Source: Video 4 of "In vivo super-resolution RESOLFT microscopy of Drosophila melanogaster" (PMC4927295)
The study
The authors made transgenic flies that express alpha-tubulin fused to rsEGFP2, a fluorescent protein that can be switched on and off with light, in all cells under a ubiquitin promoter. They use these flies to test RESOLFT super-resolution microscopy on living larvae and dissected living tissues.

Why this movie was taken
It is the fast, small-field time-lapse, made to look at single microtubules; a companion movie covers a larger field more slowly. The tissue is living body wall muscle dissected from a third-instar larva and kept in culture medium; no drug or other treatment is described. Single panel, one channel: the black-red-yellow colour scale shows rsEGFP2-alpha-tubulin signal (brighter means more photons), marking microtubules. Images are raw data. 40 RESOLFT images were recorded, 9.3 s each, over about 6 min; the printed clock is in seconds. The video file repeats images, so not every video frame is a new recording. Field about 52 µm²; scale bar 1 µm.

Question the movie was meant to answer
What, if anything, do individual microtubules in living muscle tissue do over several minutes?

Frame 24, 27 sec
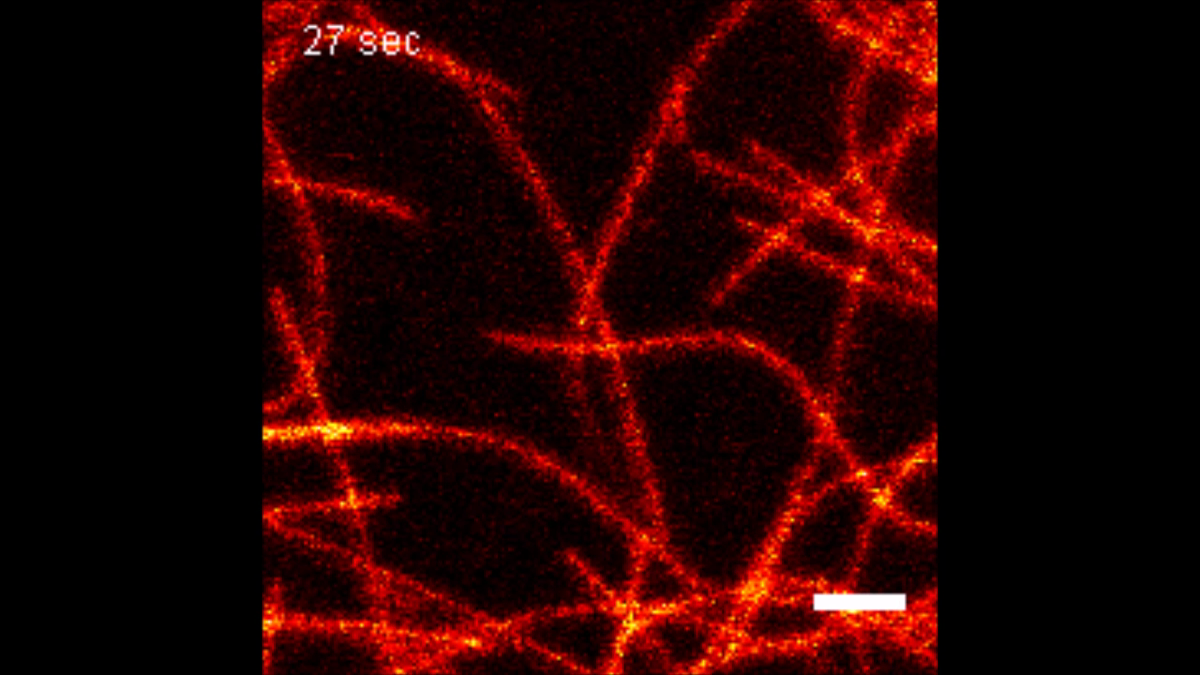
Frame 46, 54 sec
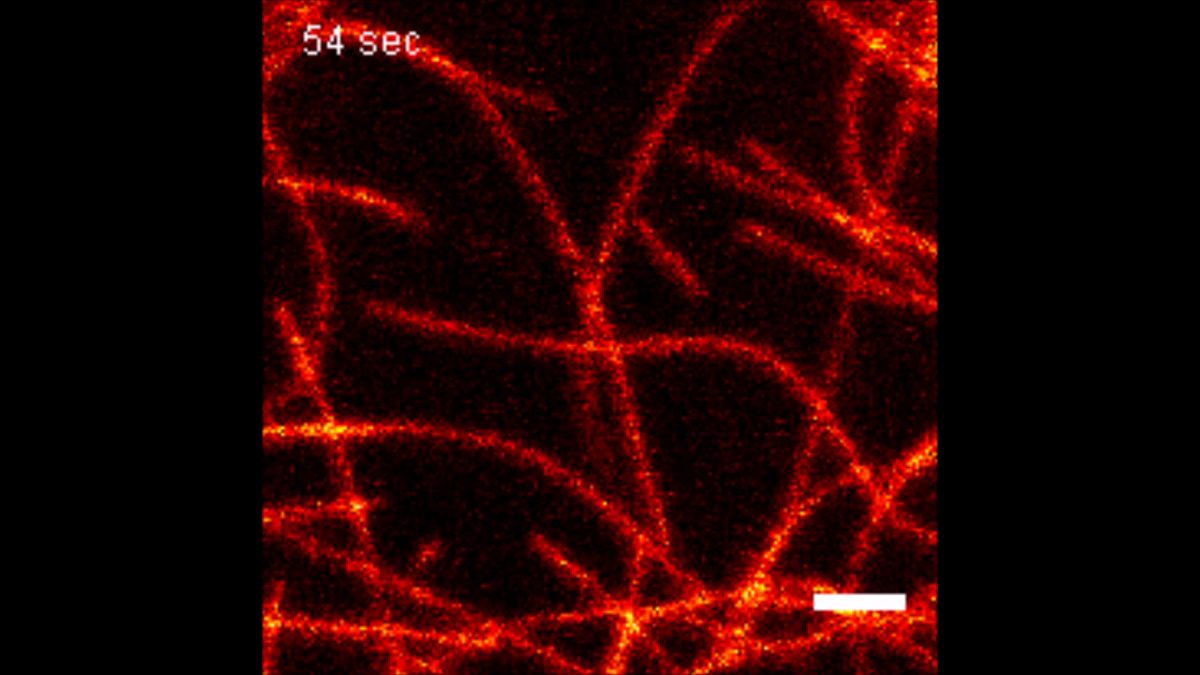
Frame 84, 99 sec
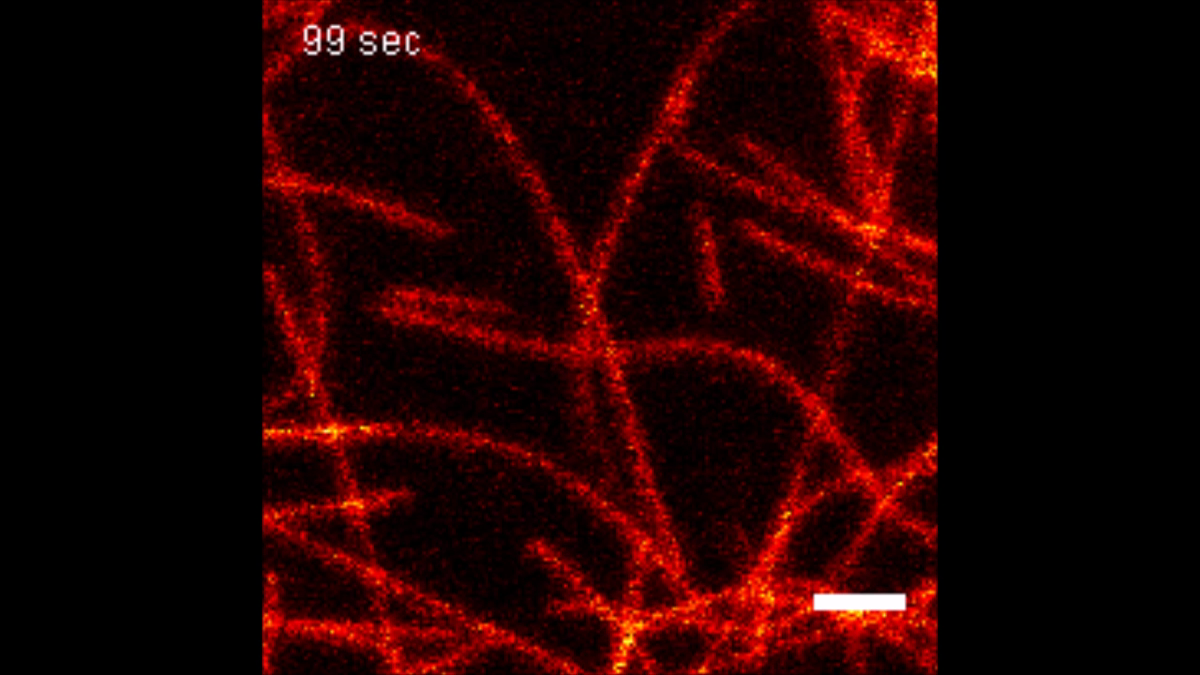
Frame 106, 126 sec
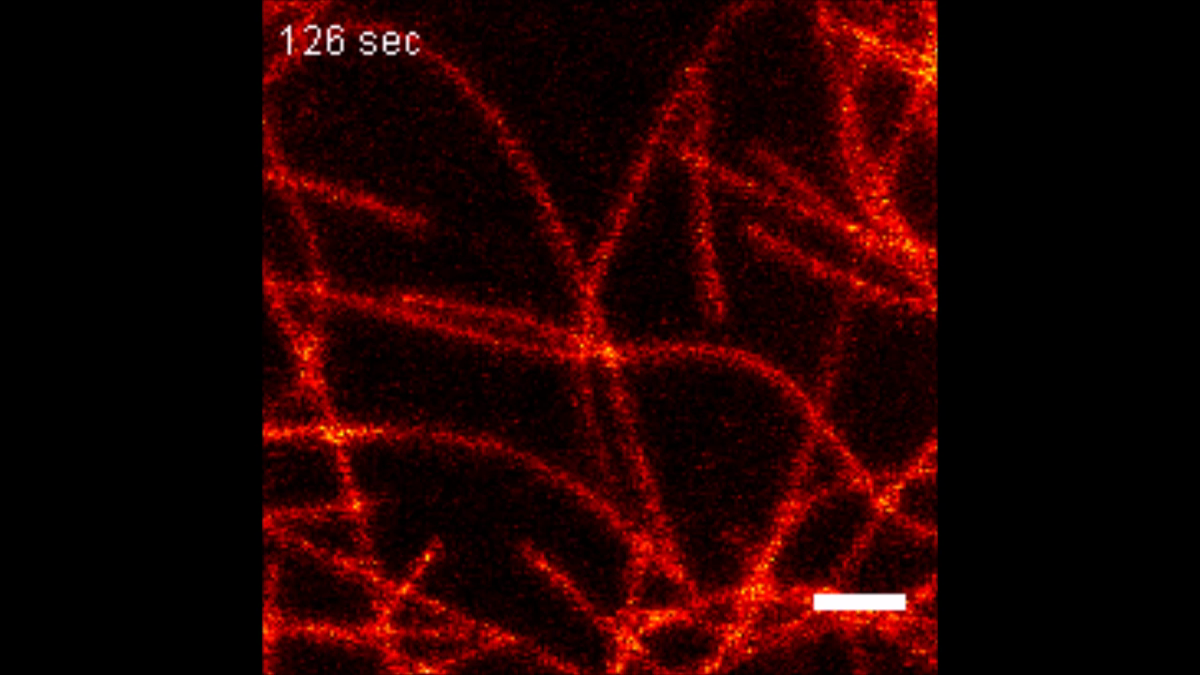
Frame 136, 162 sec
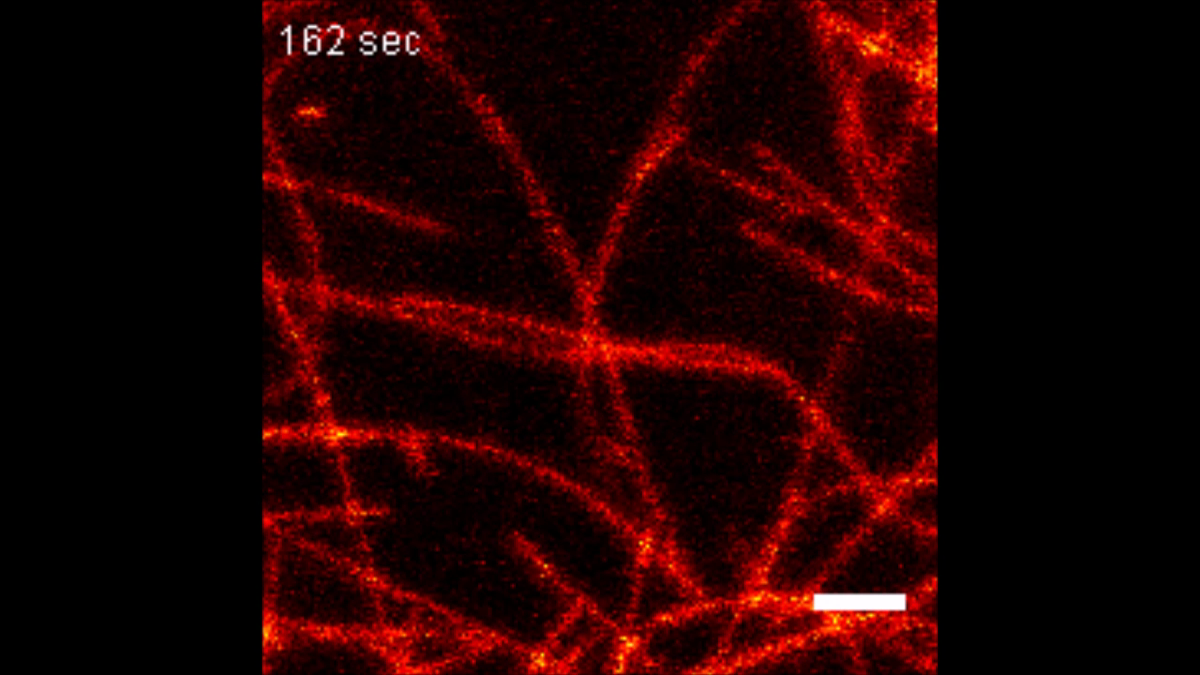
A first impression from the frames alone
A hub on the V's right arm repeatedly issues polymers and replays one across the V. Seen: a microtubule leaves the arm near here and grows to the field edge by 45 s. A polymer splays off from nearly the same place at about 180 s and crosses the left arm by 189 to 234 s. A short polymer is present there at 261 to 270 s and a small spot at 279 s. At 342 to 351 s another polymer starts there and again heads across toward the left arm, much like the one of 180 to 189 s. The notes treat these mostly as separate events, and this place is not in the summary's list of recurrent sites. Inference: a persistent element, such as a nucleator, a Golgi piece, a crosslinker holding a seed, or a lattice branch site, may sit here and bias direction as well as position.

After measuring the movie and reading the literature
One spot repeatedly starts new microtubules
In one movie of living fly muscle, all five short-lived microtubules that started on one arm of a V began within about 0.2-0.4 micrometres of the same spot over six minutes, and two of the five took nearly the same path.

Muscle microtubules mostly do not grow from a centrosome, so where new ones begin matters. In this one movie, a single spot beside a long, stable microtubule (the V's right arm) starts polymers repeatedly. Not tested, and not testable here: what the spot is, which end of each polymer is which, and whether another fast movie shows the same.

The file holds 40 distinct recordings with slow drift. After registration, all five of five automatically detected starts on that arm belong to this place. The first grows up from 18 s; the second, missed by the reader, does so from 72 s. The third begins at 153 s and crosses the left arm. The fourth appears as a spot at 252 s, just after the third vanished, grows down and shrinks back. The fifth begins at 324 s and heads left again. Their shared ends span 0.19 µm when averaged, 0.26 µm in first visible frames and 0.35 µm over all frames, on a 3.2 µm arm (P from 7.5e-5 to 7e-4). The site was picked after looking, so these values flatter it.

Two of the five follow nearly the same path (correlation 0.84-0.85; recordings outside the third episode reach 0.25 at most). The observation is confirmed.

The interpretation is only partly supported. Position points to a persistent element. Direction does not: two polymers went up, two down-left, one down, and the arm can guide those that hug it. The opposite headings also count against simple branching from the arm.

Some measurements went against my first reading. A surviving stump should have been visible if 0.1 µm long, yet the hub was no brighter than its flanks in two of three gaps; the third is ambiguous. A mostly non-tubulin focus now fits better than a stump. The five episodes do not visibly overlap, but the chance value is 0.008-0.033, and at 225-234 s the third polymer also grew at its hub-side end; if that was a second polymer, one-at-a-time fails. Its hub-side end also slipped about 0.3 µm earlier. Clustering of starts over the whole field is clear only at the smallest radius. Filaments reaching out of focus cannot be excluded.

The source paper mentions only growth and shrinkage; Figure 4B shows pieces of two episodes unmarked, and Figure 4 supplement 1 shows another field. The nearest opened paper reports static Golgi elements in mouse muscle that successively produce microtubules. Patronin/Shot foci in the fly oocyte also regrow microtubules. This is a new case of a known kind: fly larval muscle, individual polymers resolved, one path retraced. Imaging Patronin, gamma-tubulin and Golgi markers with tubulin, in depth and every 1-2 s, would decide.

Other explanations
1. Surviving stump that regrows each time: about 10%. For: D appears where C vanished. Against: no remnant in 2 of 3 gaps. A stump far below 0.1 µm is not excluded.
2. Branching from the arm's lattice: about 10%. For: starts lie on the arm. Against: headings both up (A, B) and down (C, D, E) the arm; fixed polarity is expected for augmin branches (established knowledge).
3. Filaments passing through focus, or microtubules whose other end lies deeper: about 10%. For: in-plane super-resolution only, depth diffraction-limited. Against: progressive tip growth, fast shrinkage, arm stays in focus. Not excluded without depth data.
4. Chance coincidence in a busy field: about 5%. For: post hoc choice; field-wide clustering is weak: 9 close pairs against 2.5 at 0.16 µm (P=0.002), but 11 against 7.0 at 0.27 µm (P=0.09) and 25 against 17.5 at 0.43 µm (P=0.06). Against: arm P of 1e-4 to 7e-4.
5. Oblique right-hand filament is the source: about 5%. For: its end touches the site on and off and it disappears by 171 s as C grows. Against: D and E occur after it is gone.
6. Drift, repeated frames, bleaching: excluded.

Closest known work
Nearest: PMC6759837 (passages opened). Mouse muscle fibres: static Golgi elements successively produce microtubules, periodically in few directions in wild type, stochastically in mdx. Same: repeated starts from a fixed point in muscle. Left as new: Drosophila larval muscle, a site beside an existing microtubule, individual polymers resolved, one path retraced.
PMC4943857 (passages opened): Patronin/Shot foci in the fly oocyte hold minus-end stumps that template growth in all directions. Same: repeated outgrowth from a focus. Differs: oocyte cortex; our stump test was negative in 2 of 3 gaps.
PMC4639703 (passages opened): Golgi nucleation hot spots after nocodazole washout.
PMC7349303 (review passages opened): striated-muscle organising centres; nothing on this behaviour in the passages returned.
PMC3812964 (2013 mouse muscle paper): could not be opened.
PMC6959987, PMC11128279 (branching): search openings only.

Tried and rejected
First whole-field detector gave no output; the second gave 142-214 noisy events from filament wobble; filtered to 61. Direction memory: not established (three headings in five). Strict one-at-a-time claim: withdrawn to tentative (P up to 0.033, and C's second growing end). Visible stump between episodes: negative in 2 of 3 gaps, ambiguous in the third. Field-wide clustering: significant only at the smallest radius. Video 3 as a repeat test: too slow.

